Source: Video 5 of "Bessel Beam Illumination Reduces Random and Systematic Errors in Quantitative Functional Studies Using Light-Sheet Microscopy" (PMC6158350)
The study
The authors image calcium signals in the brains of living, agarose-mounted zebrafish larvae with a light-sheet microscope, and compare two shapes of illuminating beam, Gaussian and Bessel, to see how the illumination affects the recorded signals.

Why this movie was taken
It records spontaneous activity, with no stimulus given, under Gaussian illumination. One transverse plane of a 4-day-old Tg(elavl3:H2B-GCaMP6s) larva is shown in a single greyscale panel. Neurons carry the calcium sensor GCaMP6s in their nuclei (brighter when calcium rises). The light sheet enters from the side, parallel to the rows of red and blue circles. Circles mark hand-picked cells: red and blue lie on two adjacent illumination lines; yellow are in the hindbrain. The images were despeckled and local contrast was enhanced. Calcium recordings were taken at 44 Hz and usually reduced to 5.5 Hz; the rate of this file is not stated, and no clock or scale bar is shown.

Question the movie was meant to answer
How does brightness change over time in the marked cells, and how do changes compare within and between the three groups?

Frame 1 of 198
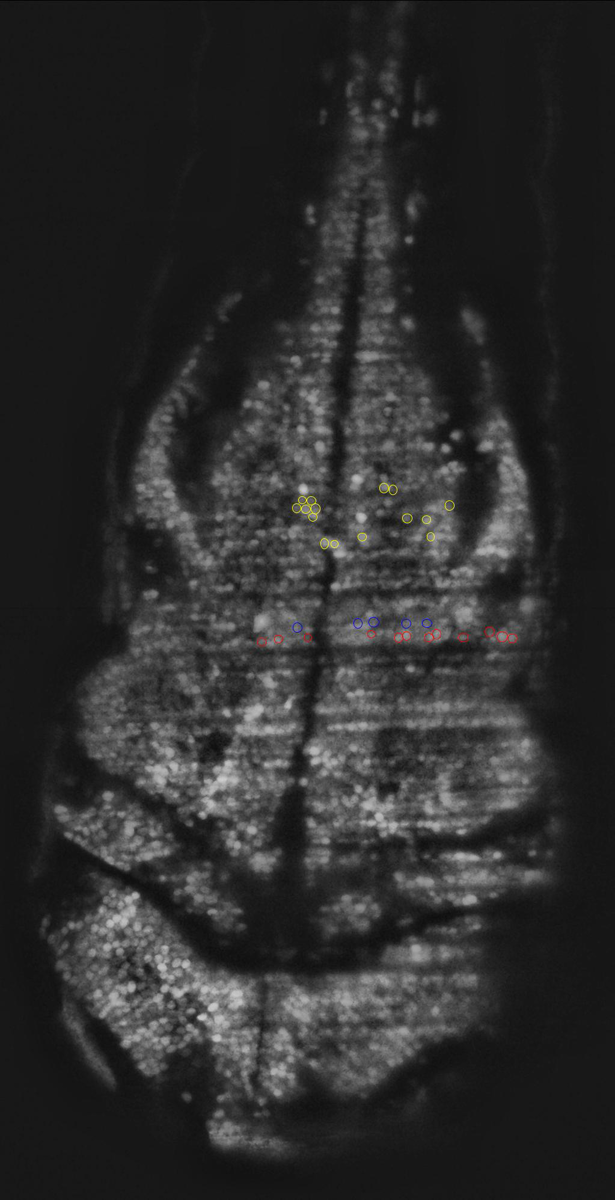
The brain of a 4-day-old zebrafish is filmed at rest, cut lengthwise so that one plane runs from the spinal cord through the hindbrain, flanking the dark midline, to a rounded region that is probably cerebellum and front hindbrain, and then to a cell-packed arc that is probably the midbrain tectum. Almost every neuron carries GCaMP6s in its nucleus, so cell bodies appear as separate dots, while fibre-rich neuropil and ventricles stay dark. When a neuron fires, calcium enters through voltage-gated channels and spreads into the nucleus, where the sensor brightens. From other work, this nuclear signal takes about 3.5 to 4 seconds to decay (PMC8154985), so it reports bursts better than single spikes. With no stimulus, any activity should come from ongoing circuits; hindbrain networks, for example, drive eye movements and swimming.

At this moment neurons differ in brightness: a few hindbrain nuclei near the marked yellow cells outshine their neighbours, but the yellow cluster beside the midline does not. One frame cannot tell recent firing from high sensor expression, so this serves only as a baseline. Bands along the light path cross both sides of the midline, through unrelated cells, and probably reflect uneven illumination. The test is therefore whether red and blue cells change together along their shared light lines, and whether yellow hindbrain neurons change independently of this, as true circuit activity would.

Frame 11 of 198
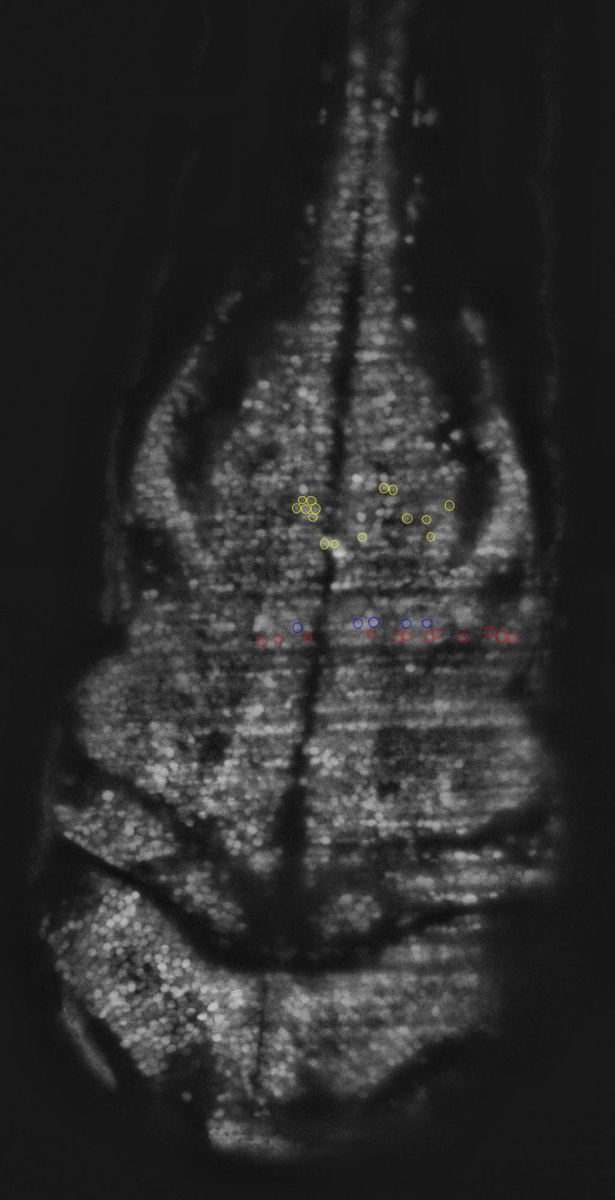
A coordinated burst is probably starting in the spinal cord and the hindbrain beside the midline. Spinal neurons and medial hindbrain neurons on both sides begin to brighten together at about frame 7; nearly half of the cord nuclei gain more than a fifth by frame 11, while the frontal midbrain arc stays flat. Single nuclei at different levels, on many light lines, rise together, which illumination on one line cannot explain. In other larvae, synchronous spinal activity accompanies fictive swimming (PMC3620503), so this could be a swim attempt, but no muscle or tail is recorded here.

A few nuclei do the opposite. One beside the dense yellow cluster and one across the midline fade, as expected if calcium is being cleared after earlier firing, although a slight dimming of the whole field over the first few frames contributes. A few nuclei at the midline, just rostral to the central yellow pair, brighten.

Among marked yellow neurons, one of the outer pair nearest the spinal cord rises by about a third; the dense cluster stays flat. Red and blue cells flicker in opposite directions from frame to frame, and unrelated tissue across the midline does the same, which points to a beam shifting between the two lines rather than to shared firing.

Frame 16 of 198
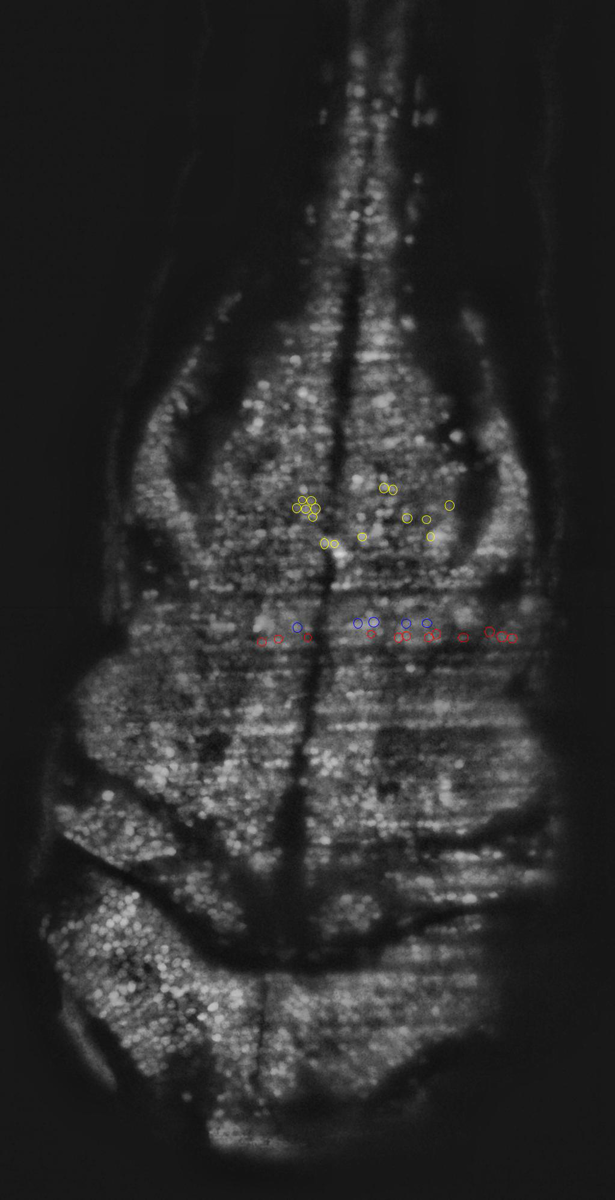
The burst is spreading through the hindbrain as the spinal cord reaches its peak. Cord nuclei level off at about frame 16, while medial hindbrain neurons on both sides are still rising and many caudal hindbrain nuclei are only halfway up. The cord therefore leads on average by a few frames, although the ranges overlap and the slow nuclear sensor blurs onset, so this does not show that the cord drives the brain.

Within this wave, a few nuclei along the outer flank of the caudal hindbrain, on the side of the dense yellow cluster, brighten by about half. A compact lateral group beside the most rostral outer yellow cell, on the other side, also starts to rise. Such rises in single cells at many levels fit calcium building up during firing; a change in light would lift unrelated cells on the same line.

Marked neurons join in: one of the outer pair nearest the spinal cord, the outer cell nearest the midline and the cell beside the lateral group all rise. The dense yellow cluster stays nearly flat. One blue cell climbs about a third above the steadier blue cells on its line since the start, so it probably has a calcium signal of its own beneath the shared flicker.

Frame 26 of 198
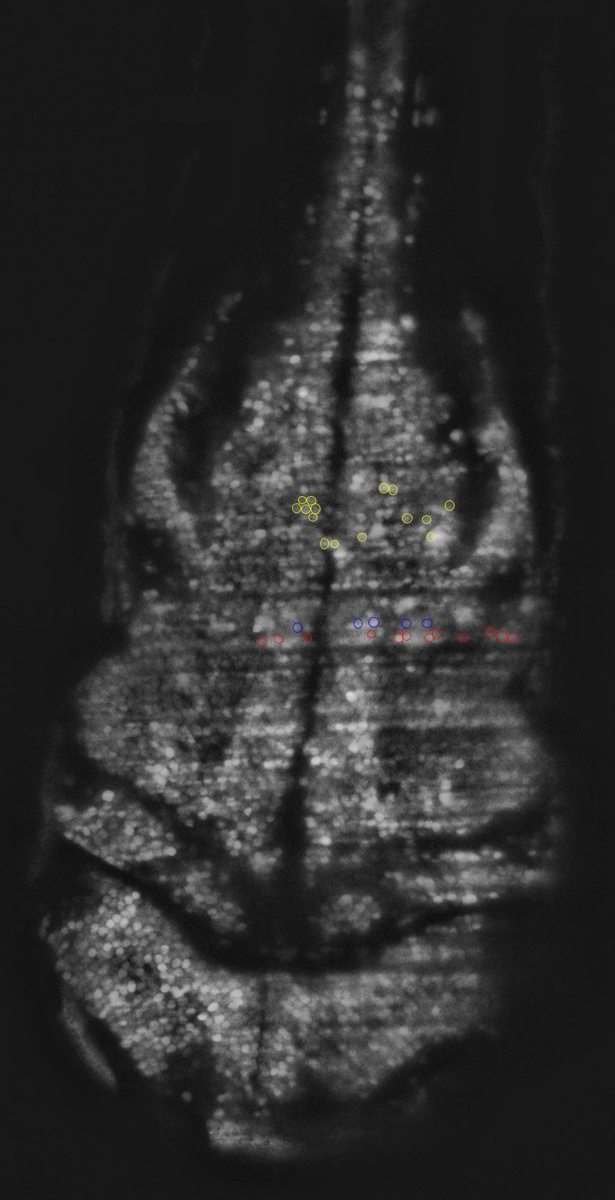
Activity is reaching further forward while the spinal cord begins to quieten. Cord nuclei fall slightly from their peak, medial hindbrain neurons stay bright, and neurons beside the midline in the front hindbrain, rostral to the red line, brighten strongly. They lie mainly on the side of the outer yellow cells. The peak of activity has therefore moved forward, which could reflect signals passed between groups or simply different firing durations. The caudal flank nuclei peak near frame 20 and remain bright, so their calcium has not cleared; the midline nuclei dim modestly.

The compact lateral group beside the most rostral outer yellow cell brightens further and stays bright. The marked cell at its edge rises with it, though glow from neighbours could contribute. Both cells of the outer pair nearest the spinal cord are also well above their starting level, while the dense yellow cluster stays quiet.

One red cell rises about 40 percent above other red cells on its line, and so does an unmarked neighbour; one blue cell also stays high. Light shared along a line cannot produce such single-cell rises. Beneath them, the red and blue lines still flicker in opposite directions on both sides of the midline, as expected from a shifting beam.

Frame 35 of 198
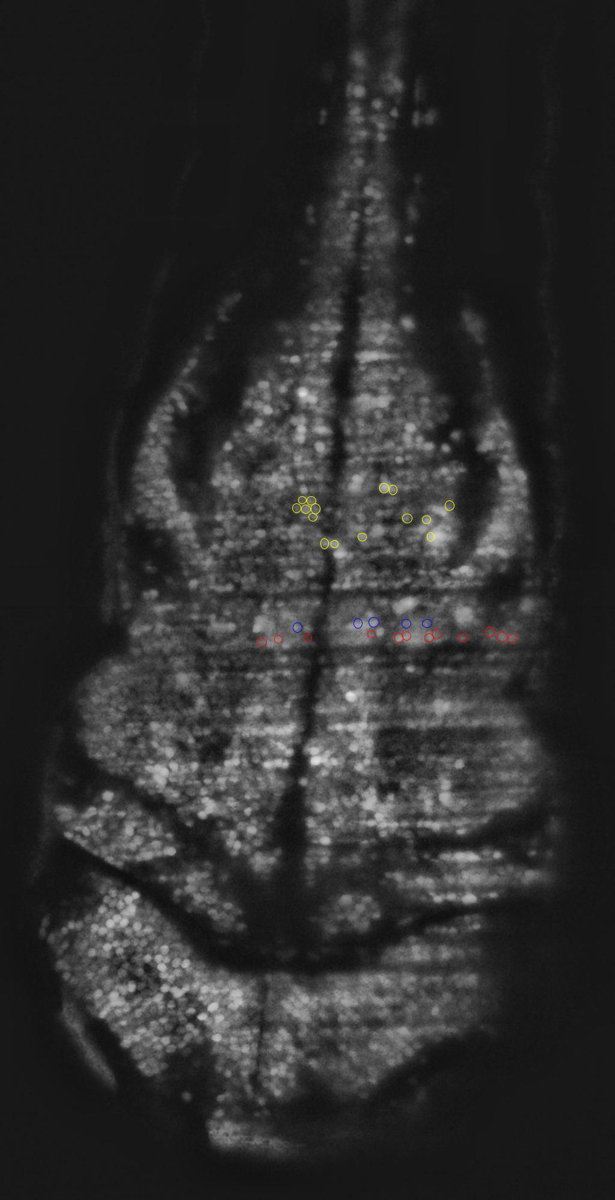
The wave is passing its peak, and neighbouring groups leave it at different times. Medial hindbrain nuclei on the side of the outer yellow cells fade, while those on the side of the dense cluster mostly hold and a few still climb, including a caudal nucleus close to the midline. The two sides are therefore not locked together once the burst is under way. The caudal flank nuclei now begin to fade, as expected once firing slows and calcium is cleared.

The compact lateral group beside the most rostral outer yellow cell stays near its maximum, so its neurons are still firing or their calcium has not cleared. The marked neurons diverge too. In the outer pair nearest the spinal cord, one cell is still inching up while its partner is already falling, and the outer cell just caudal to the lateral group reaches its peak. The dense cluster stays quiet.

The red cell that rose earlier falls part of the way back but remains above other red cells on its line, as does its unmarked neighbour. Because the rise and decline are slow and confined to single cells, they fit nuclear calcium. The faster flicker shared along the whole line still fits changing illumination.

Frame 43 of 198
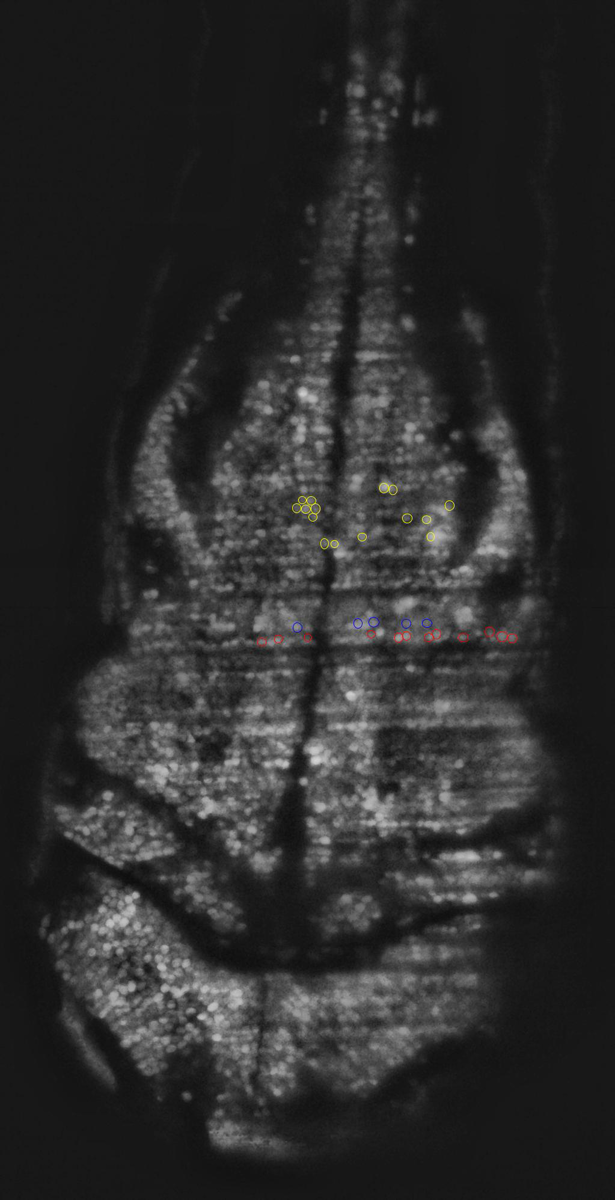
The burst is now winding down across the spinal cord and hindbrain. Half of the cord nuclei lose more than a sixth of their brightness, medial hindbrain nuclei on both sides dim by about a tenth, and the lateral group beside the most rostral outer yellow cell dims too. Gradual loss across these separate groups, while the frontal midbrain arc holds its level, fits firing that has slowed and calcium leaving the nuclei; bleaching should dim the arc as well.

Most marked yellow neurons follow this decline. The brighter cell of the outer pair nearest the spinal cord, which had still been rising, turns down at about the same rate as the lateral group, and its partner falls further. One exception is the outer cell just caudal to the lateral group, which holds its peak. Hindbrain neurons therefore share the burst but do not stop together. The dense cluster shows no clear change.

Two blue cells diverge: the one that rose early falls back, while the one across the midline, on the side of the dense cluster, starts a rise of its own, about a sixth above its line's steadier cells. Red and blue lines keep exchanging brightness within a few frames, as a shifting beam would do.

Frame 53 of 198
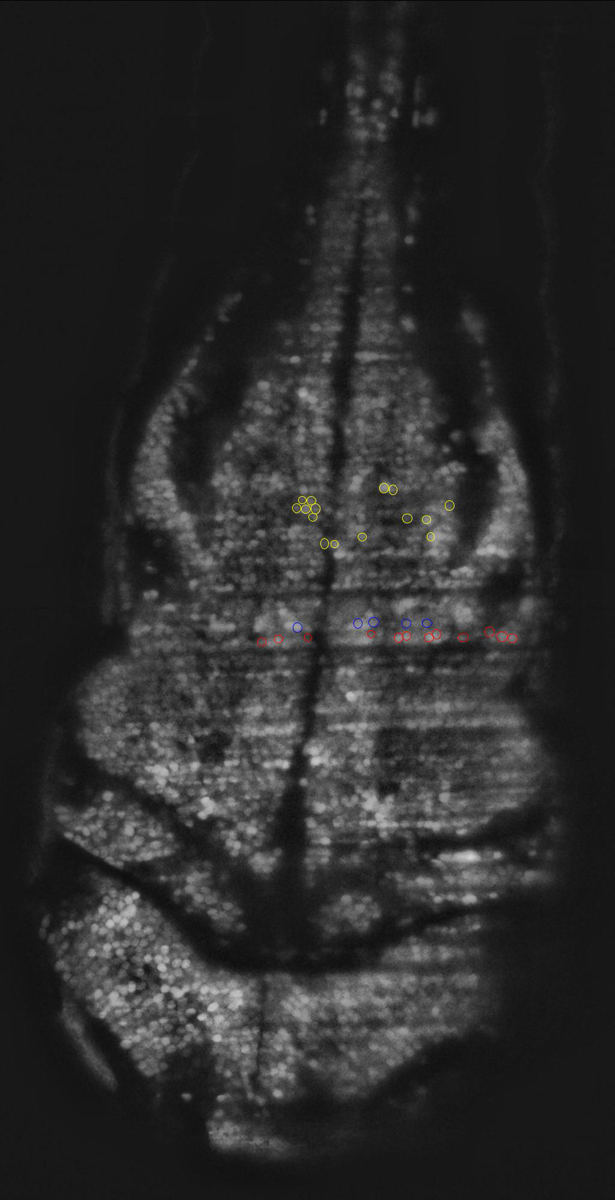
The shared burst keeps draining away while a few separate neurons switch on. Cord and medial hindbrain nuclei fall again, along with the lateral group beside the most rostral outer yellow cell and the caudal nucleus near the midline on the side of the dense yellow cluster. The frontal midbrain arc keeps its level, so calcium clearance explains the losses better than bleaching.

Against this decline, the blue cell on the side of the dense cluster climbs to about one and a half times the level of the steadier blue cells on its line. Farther forward, on the side of the outer yellow cells, two bright bodies behind the dark cleft in front of the cerebellar region are also brightening. These late, slow, local rises show that spontaneous firing is not confined to one common wave.

The marked cell of the outer pair nearest the spinal cord fades at nearly the pace of the lateral group, so it is not outlasting it. The outer cell just caudal to that group is still close to its peak, through continued firing or slower clearance. The dense cluster stays quiet. The red cells dim together, largely as their line darkens, and none shows a new rise of its own.

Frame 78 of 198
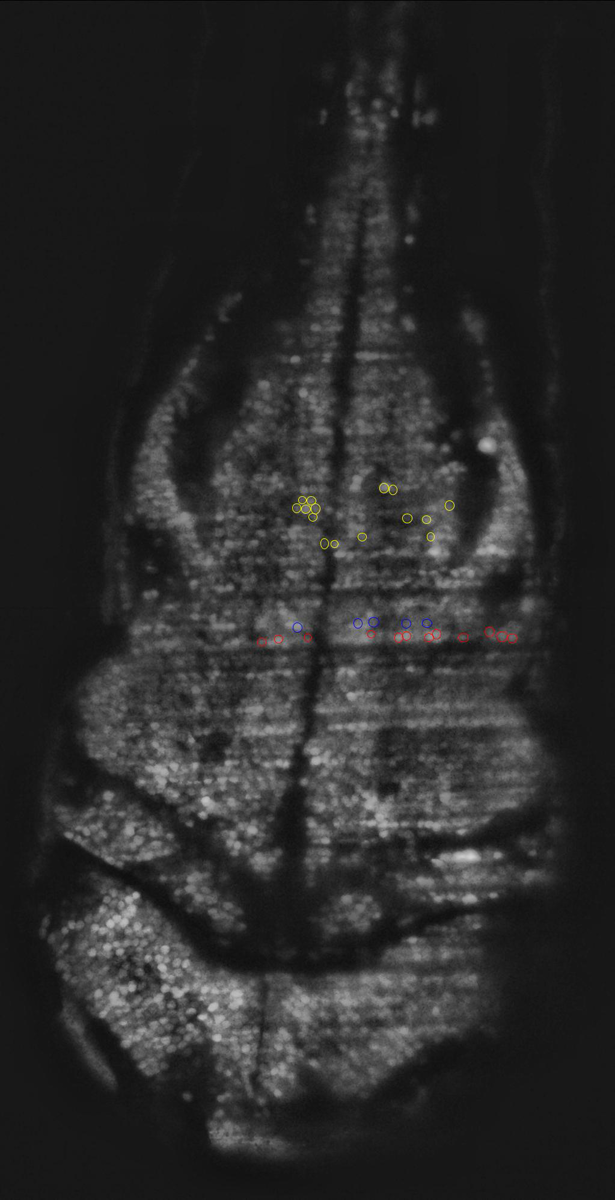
One object at the lateral edge of the hindbrain probably undergoes a slow calcium rise as the earlier burst finishes. At the inner border of the lateral cell strip, beyond the dark neuropil and caudal to the marked outer yellow cells, a spot that barely stood out brightens over about 20 frames and ends as the brightest object in that region. Its unevenness has another source: its quick flashes match those of other cells along the same light line toward the midline. With that shared flicker discounted, a smooth rise of about half remains, which its neighbours do not share. Sustained firing fits this; a cell drifting slowly into the plane remains possible, because the spot looks larger than nearby nuclei.

Two other late groups stay active. The pair of bright bodies behind the cleft in front of the cerebellar region rises to a plateau, and the blue cell on the side of the dense cluster holds about one and a half times the level of steadier cells on its line.

The cord and medial hindbrain have fallen back to low levels, and the lateral group beside the most rostral outer yellow cell dims further. Both outer cells watched earlier, in the pair nearest the spinal cord and just caudal to the lateral group, fade slowly. The dense yellow cluster shows no clear rise.

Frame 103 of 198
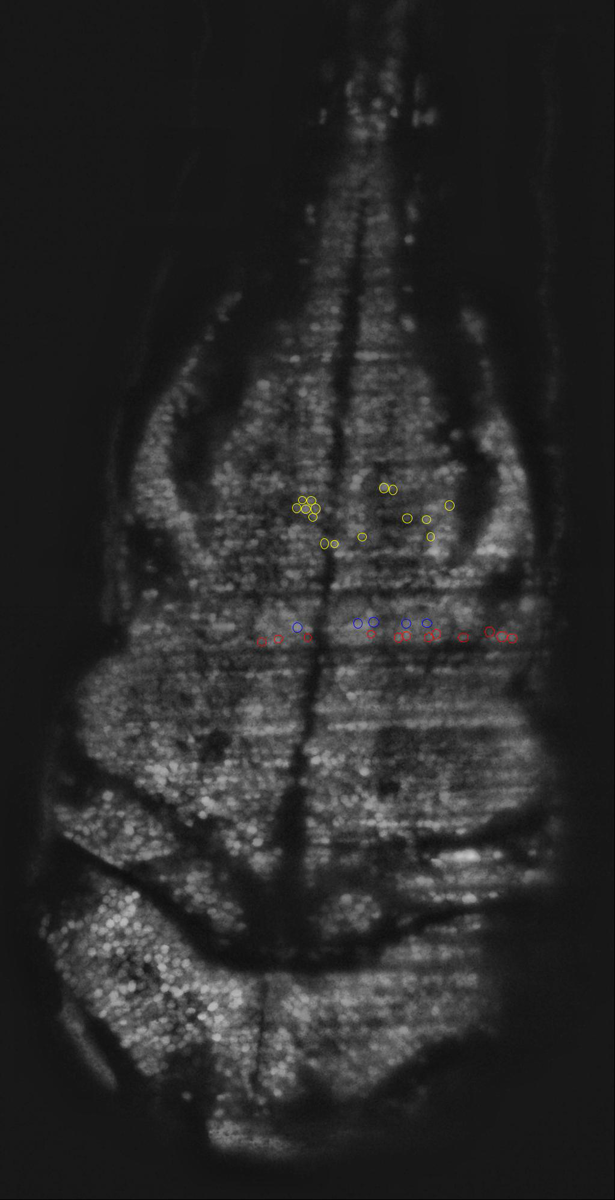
The lateral hindbrain spot stays bright through most of the interval and only begins to decline near its end. Its sharp dips and flashes match flicker along its light line; with that discounted, its brightness holds a broad plateau and then falls gradually. That slow time course fits sustained firing and nuclear clearance better than an object darting through the sheet, although slow movement in depth is not excluded.

A new rhythm probably starts in the central hindbrain. At about frames 87 and 100, the central yellow pair and other neurons beside the midline brighten by small steps and relax within several frames. The spinal cord brightens at about the same times. Shared pulses across cells on different light lines suggest brief bursts in a motor-related network, and the tissue shifts too little in the plane to explain them.

Local slow activity also continues. The pair of bright bodies behind the cleft in front of the cerebellar region remains at its plateau, and one nucleus near the front of the hindbrain, on the side of the dense cluster, rises by about half from frame 96. The blue cell that rose late now declines. The dense cluster is quiet apart from a faint echo in its most rostral cell. Red cells vary with their line.

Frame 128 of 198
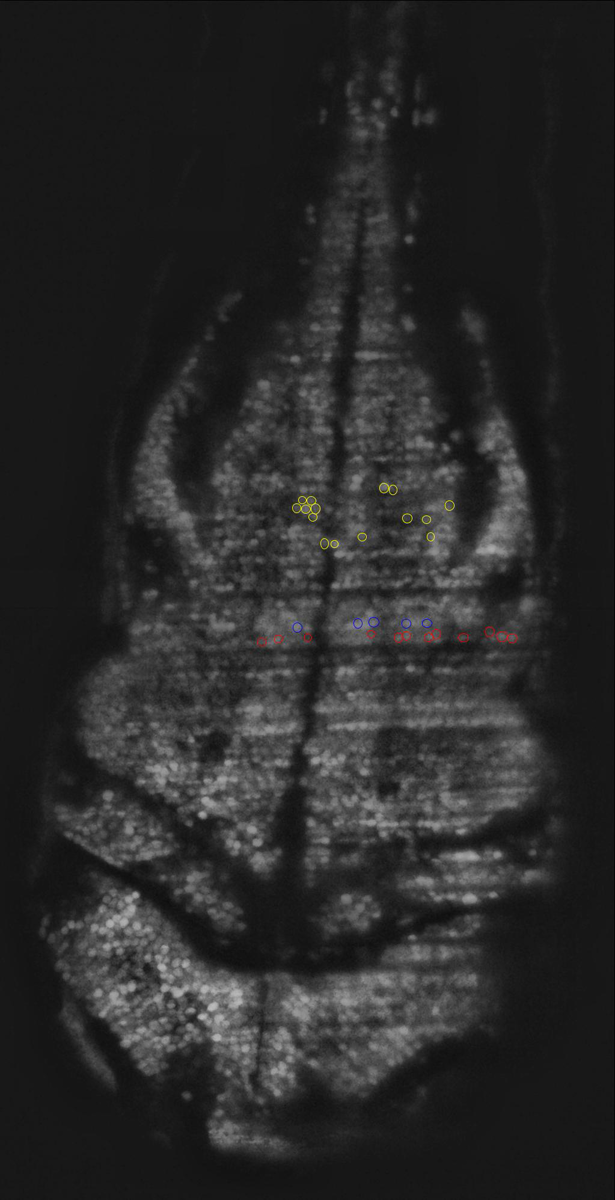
The resting motor network is probably bursting again. Around frame 112, neurons beside the midline on both sides of the hindbrain brighten together with the spinal cord, then relax over about ten frames; a weaker pulse follows at 129, just as the interval ends. The marked central pair, the most rostral cell of the dense cluster and the outer cell nearest the midline join in, while the rest of the dense cluster barely changes. Rapid rise and slower decay, shared by selected cells on many light lines, fits calcium from brief bursts. In other larvae, repeated synchronous spinal activity accompanies fictive swimming (PMC3620503); no tail record confirms that here.

Slower activity is ending elsewhere. The pair of bright bodies behind the cleft in front of the cerebellar region loses much of its signal, the late-rising blue cell nears its baseline, and the lateral hindbrain spot settles back to its old level. Brief flashes that remain at that spot are shared with its light line, so they mark changing illumination.

Late in the interval, red cells on both sides of the midline dim within a frame or two as the blue cells brighten. Opposite changes on adjacent lines, in marked and unmarked tissue alike, fit a beam shifting between them rather than firing.

